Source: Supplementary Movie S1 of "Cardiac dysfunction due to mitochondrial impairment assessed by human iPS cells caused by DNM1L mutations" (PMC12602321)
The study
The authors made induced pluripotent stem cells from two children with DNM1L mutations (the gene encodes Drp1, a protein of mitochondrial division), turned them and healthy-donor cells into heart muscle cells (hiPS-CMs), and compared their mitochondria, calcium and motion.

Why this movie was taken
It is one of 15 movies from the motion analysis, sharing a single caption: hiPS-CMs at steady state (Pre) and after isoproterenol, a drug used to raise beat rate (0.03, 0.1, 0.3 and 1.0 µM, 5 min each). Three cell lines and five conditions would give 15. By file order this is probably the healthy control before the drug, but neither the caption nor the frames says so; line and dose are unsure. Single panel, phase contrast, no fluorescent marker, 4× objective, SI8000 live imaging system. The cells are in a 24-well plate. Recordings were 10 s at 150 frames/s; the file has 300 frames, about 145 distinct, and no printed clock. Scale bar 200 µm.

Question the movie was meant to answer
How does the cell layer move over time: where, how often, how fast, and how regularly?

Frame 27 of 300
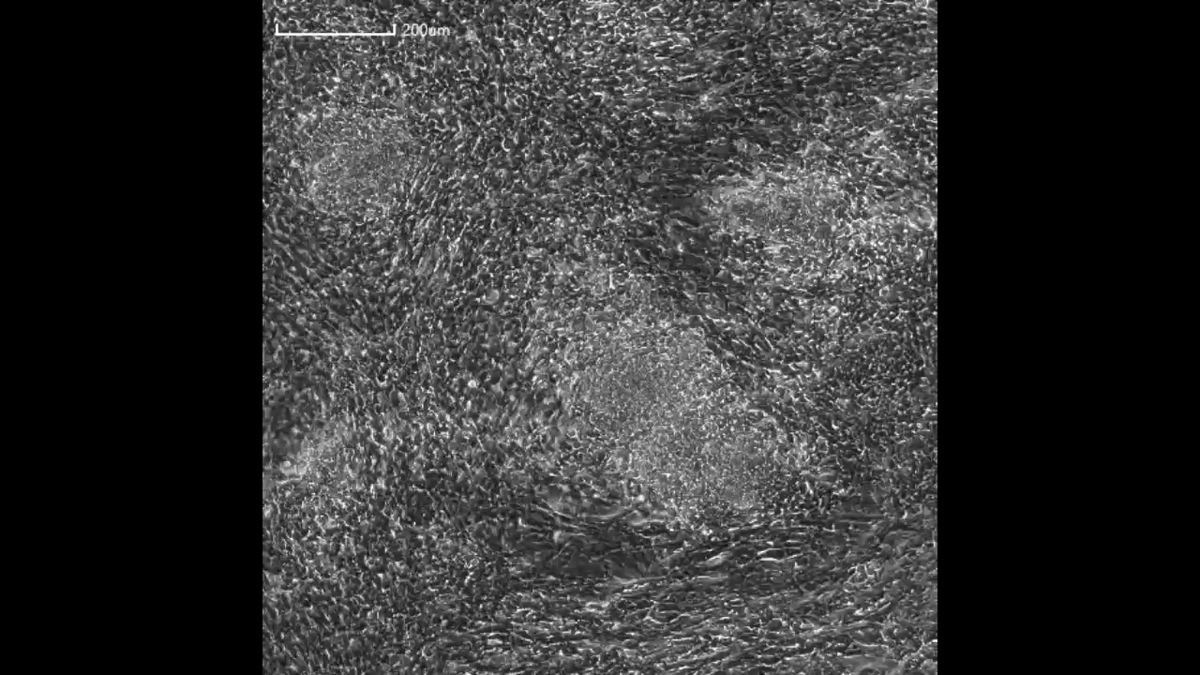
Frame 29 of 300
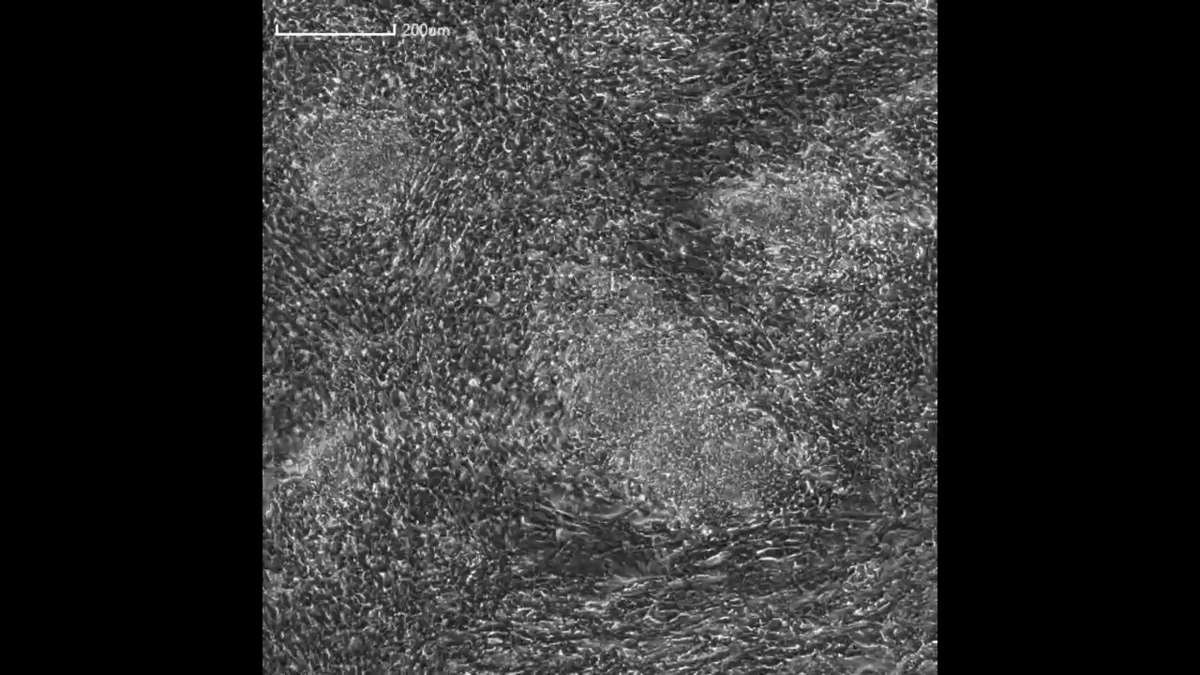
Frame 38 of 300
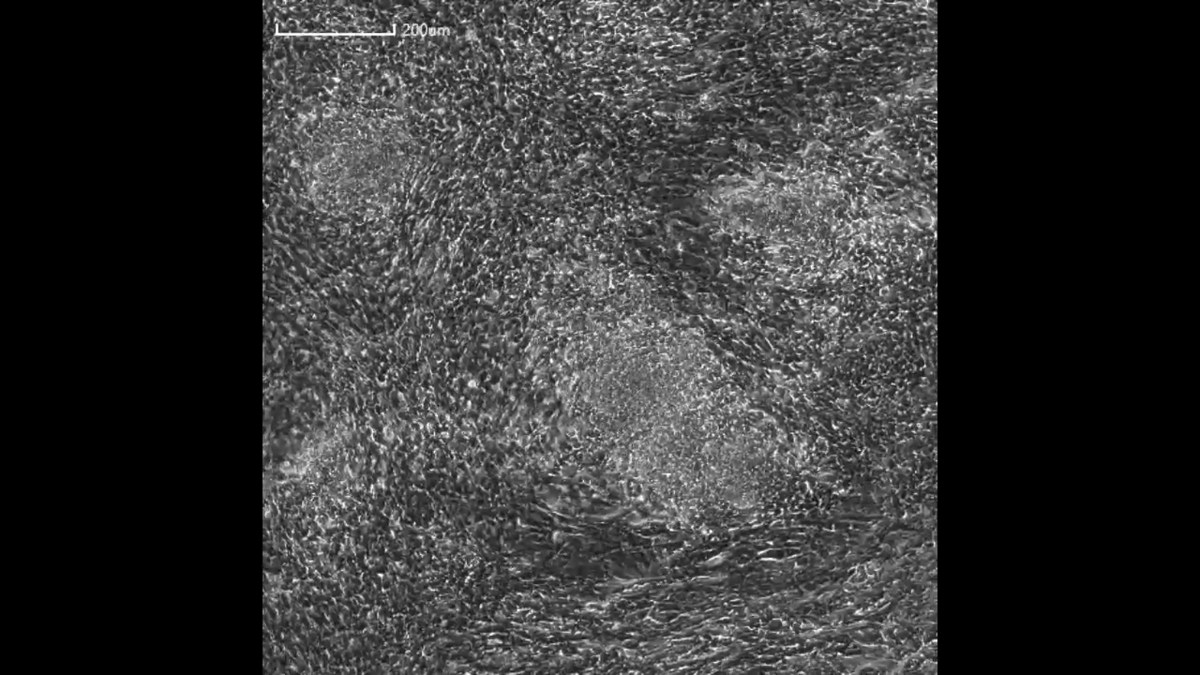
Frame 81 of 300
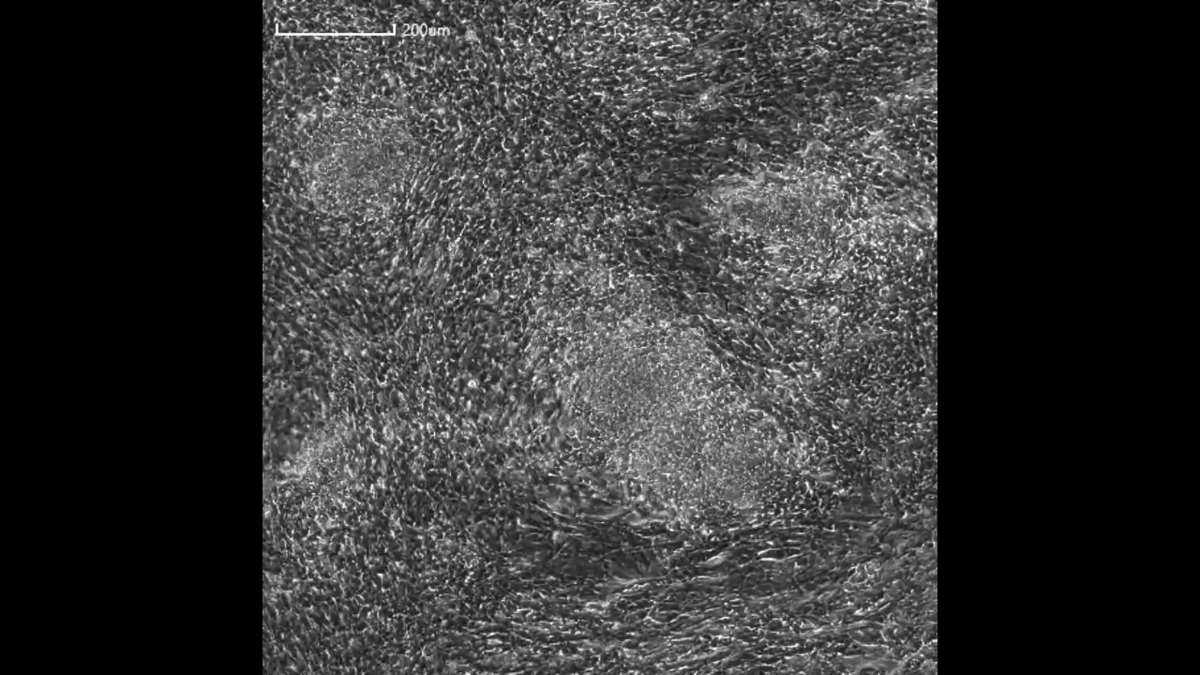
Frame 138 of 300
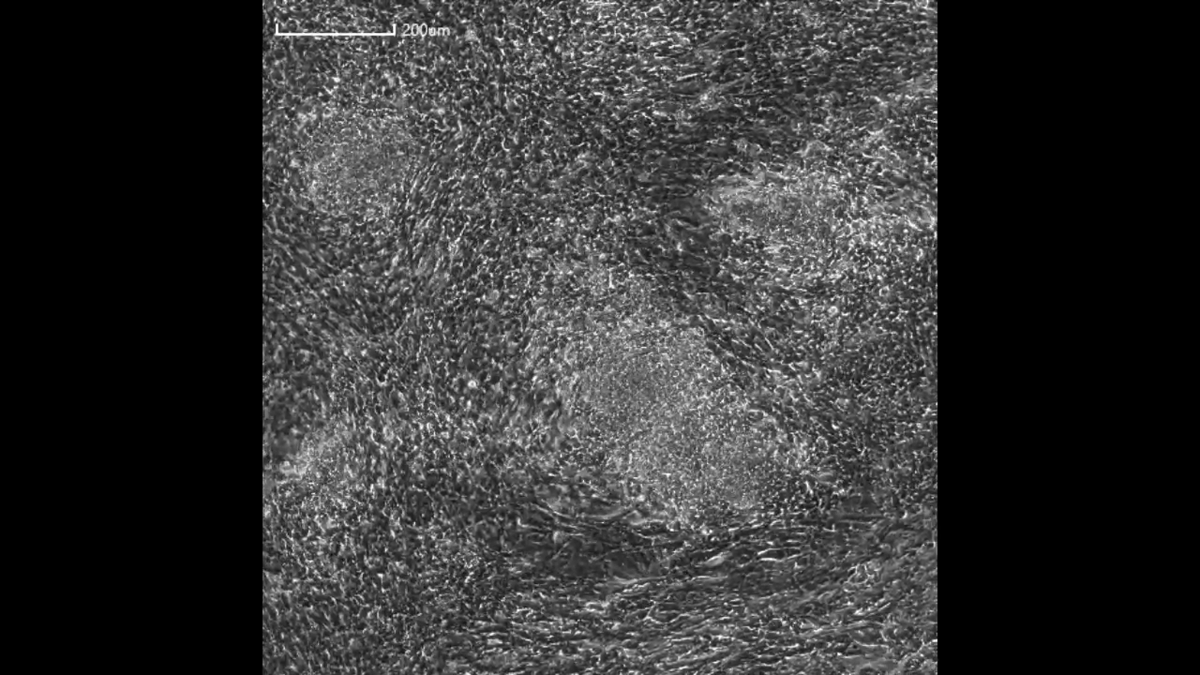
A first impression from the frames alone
The sheet converges on a patch that barely moves, with shortening concentrated at its border. Seen and measured in the notes: in all eight beats the dark band (about 9 µm), the lower-left flank (about 8 µm) and the tip (about 6 µm) move toward the central patch, while its core moves 1–2 µm or less. Tissue at the border loses roughly 5–9% of its area at peak, and tissue behind the moving cells stretches by a few per cent. Established: displacement falls to zero where opposing pulls balance, so a still area may be contracting strongly or may be a passive stiff anchor. Inference: the patches act as mechanical focal points that organise the beat of the whole sheet. A motion-speed readout would score them as nearly inactive even if they carry high force, which matters when cell lines are compared by motion.

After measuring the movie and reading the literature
Beating sheet shortens beside one still patch
In one field of beating heart cells, tissue on one side of a dense, slow-moving patch shortens most while the patch itself shrinks slightly and peaks earlier; the other two fields examined show no such inward pull, so this is a local pattern in 1 of 3 fields and not a general role of patches.

Against the claim first: in 2 of 3 independent fields, tissue moves away from the granular patches, not toward them. S6 and S11, which match patients 1 and 2 by beat rate, show ring motion of -0.89 and -0.53 µm, with the same sign at every shortening phase tested. S12 agrees weakly. This meets the first reader's own refutation test. S2 and S5 repeat the pattern but show the S1 field.

In S1 itself the reported movements are real. The dark band moves 9.7 µm, the lower-left flank 9.2 µm and the tip 6.1 µm, and core points 0.5-2.2 µm. All 8 beats agree, and noise is about 0.05 µm. An imposed 4% contraction was read as 3.9% in the patch. Borders shorten more than shuffled outlines give (-1.46% against -0.35%, fraction 0.002). But the pull on the central patch comes from top and left; tissue at right moves outward; and 2 of 4 patches have no shortening ring. Low motion in patches is not significant (0.092), and 42% of the strongest shortening lies far from patches. Only 26% of the slowest tissue is in patches.

Is the slow patch inert? Its core shortens by about 1.6% in S1 and S2 and 1.2% in S5, and peaks before its left border in 8 of 8 beats of S1, 4 of 4 of S2 and 4 of 4 of S5, by roughly 60-90 ms. The shrinkage then reverses while the border continues. That order is seen. That the core contracts actively and is pulled open is inferred: no calcium, force or staining test is possible here. The timing is also not clearly special to the patch, since 5-9% of randomly placed shortening regions peak as early.

The best explanation is ordinary: an attached sheet whose regions differ in strength and timing and pull on one another. The nearest paper, PMC5583397, already says contraction centres "often do not correspond to areas with high displacement". PMC9299844 describes strong cells stretching weaker neighbours on rigid surfaces and then giving way; PMC7511828 suggests a passively stretched centre. What remains is one patch's geometry and timing in one field.

The source paper gives beat rate and speeds per field only: Fig. 5, Fig. S5 traces and text. A mean-motion readout would understate patches here only moderately (2.4 µm inside, 3.9 µm far away). Nothing measured shows that patches bias the comparison of cell lines.

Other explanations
1. Patches are focal points organising the whole sheet (first reader): about 8%. For: border shortening exceeds shuffled outlines in S1, S2 and S5 (0.002 each). Against: those are 1 field; one-sided, 2 of 4 patches; in S6 and S11 tissue moves away from patches (ring inward motion -0.89 and -0.53 µm, fraction of shuffles as low 0.016 and 0.022), and ring strain is positive (+0.43%, +0.49%; not significant, 0.87 and 0.94).
2. Patch is a passive stiff anchor: about 12%. For: low motion; cultures about 81% troponin-T positive, so non-muscle cells exist. Against: the core shrinks early in 16 of 16 beats, though not proven active.
3. Tracking artefact: under 3%. Against: synthetic contraction recovered in the patch; same result with windows of 21-49 px.
4. Differences in activation timing as the sole cause: about 5%. For: half-rise differs by about 2 frames across the field, and early-peaking regions are not unique to the patch. Against: border shortening is present through the shortening phase.

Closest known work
NEAREST: PMC5583397 (passages read; Sci Rep 2017), optical flow on iPSC-cardiomyocyte cultures. Same: negative divergence used to separate active contraction from passive deformation; contraction centres often do not correspond to areas of high displacement. Differs: contractile areas co-localise with myosin IIa; no border ring or early-peaking core in the passages read.
PMC9299844 (passages read): hiPSC-CM on rigid surfaces; strong cells shorten and then give way, weaker neighbours are stretched. Differs: 100 µm motion traces and a 1D model.
PMC7511828 (passages read): SI8000 vectors on sheets; relaxation begins centrally and the centre may be passively stretched. Differs: no strain map or patches.
PMC5940117, PMC5805275: seen in search only, not opened.
Left as new: only the particular geometry and timing round one patch in one field.

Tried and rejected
Drift, codec, texture artefacts. Windows 21, 33, 49 px. Shuffled-outline null with shifts, rotations, flips. Wrong beat phase as reason for absence in S6 and S11. Core timing special to the patch: tested, not clearly so (0.051, 0.053, 0.091). A check returned no output and was rerun as; a check printed S1 only, so S2 was rerun with S5 in a check. Limits: 3 independent fields; lower patches in S6 and S11 are cut by the frame; part of the S11/S12 outline was set by hand; S12 strain is small; neighbouring grid points are correlated, so shuffle fractions are approximate and uncorrected for several statistics.

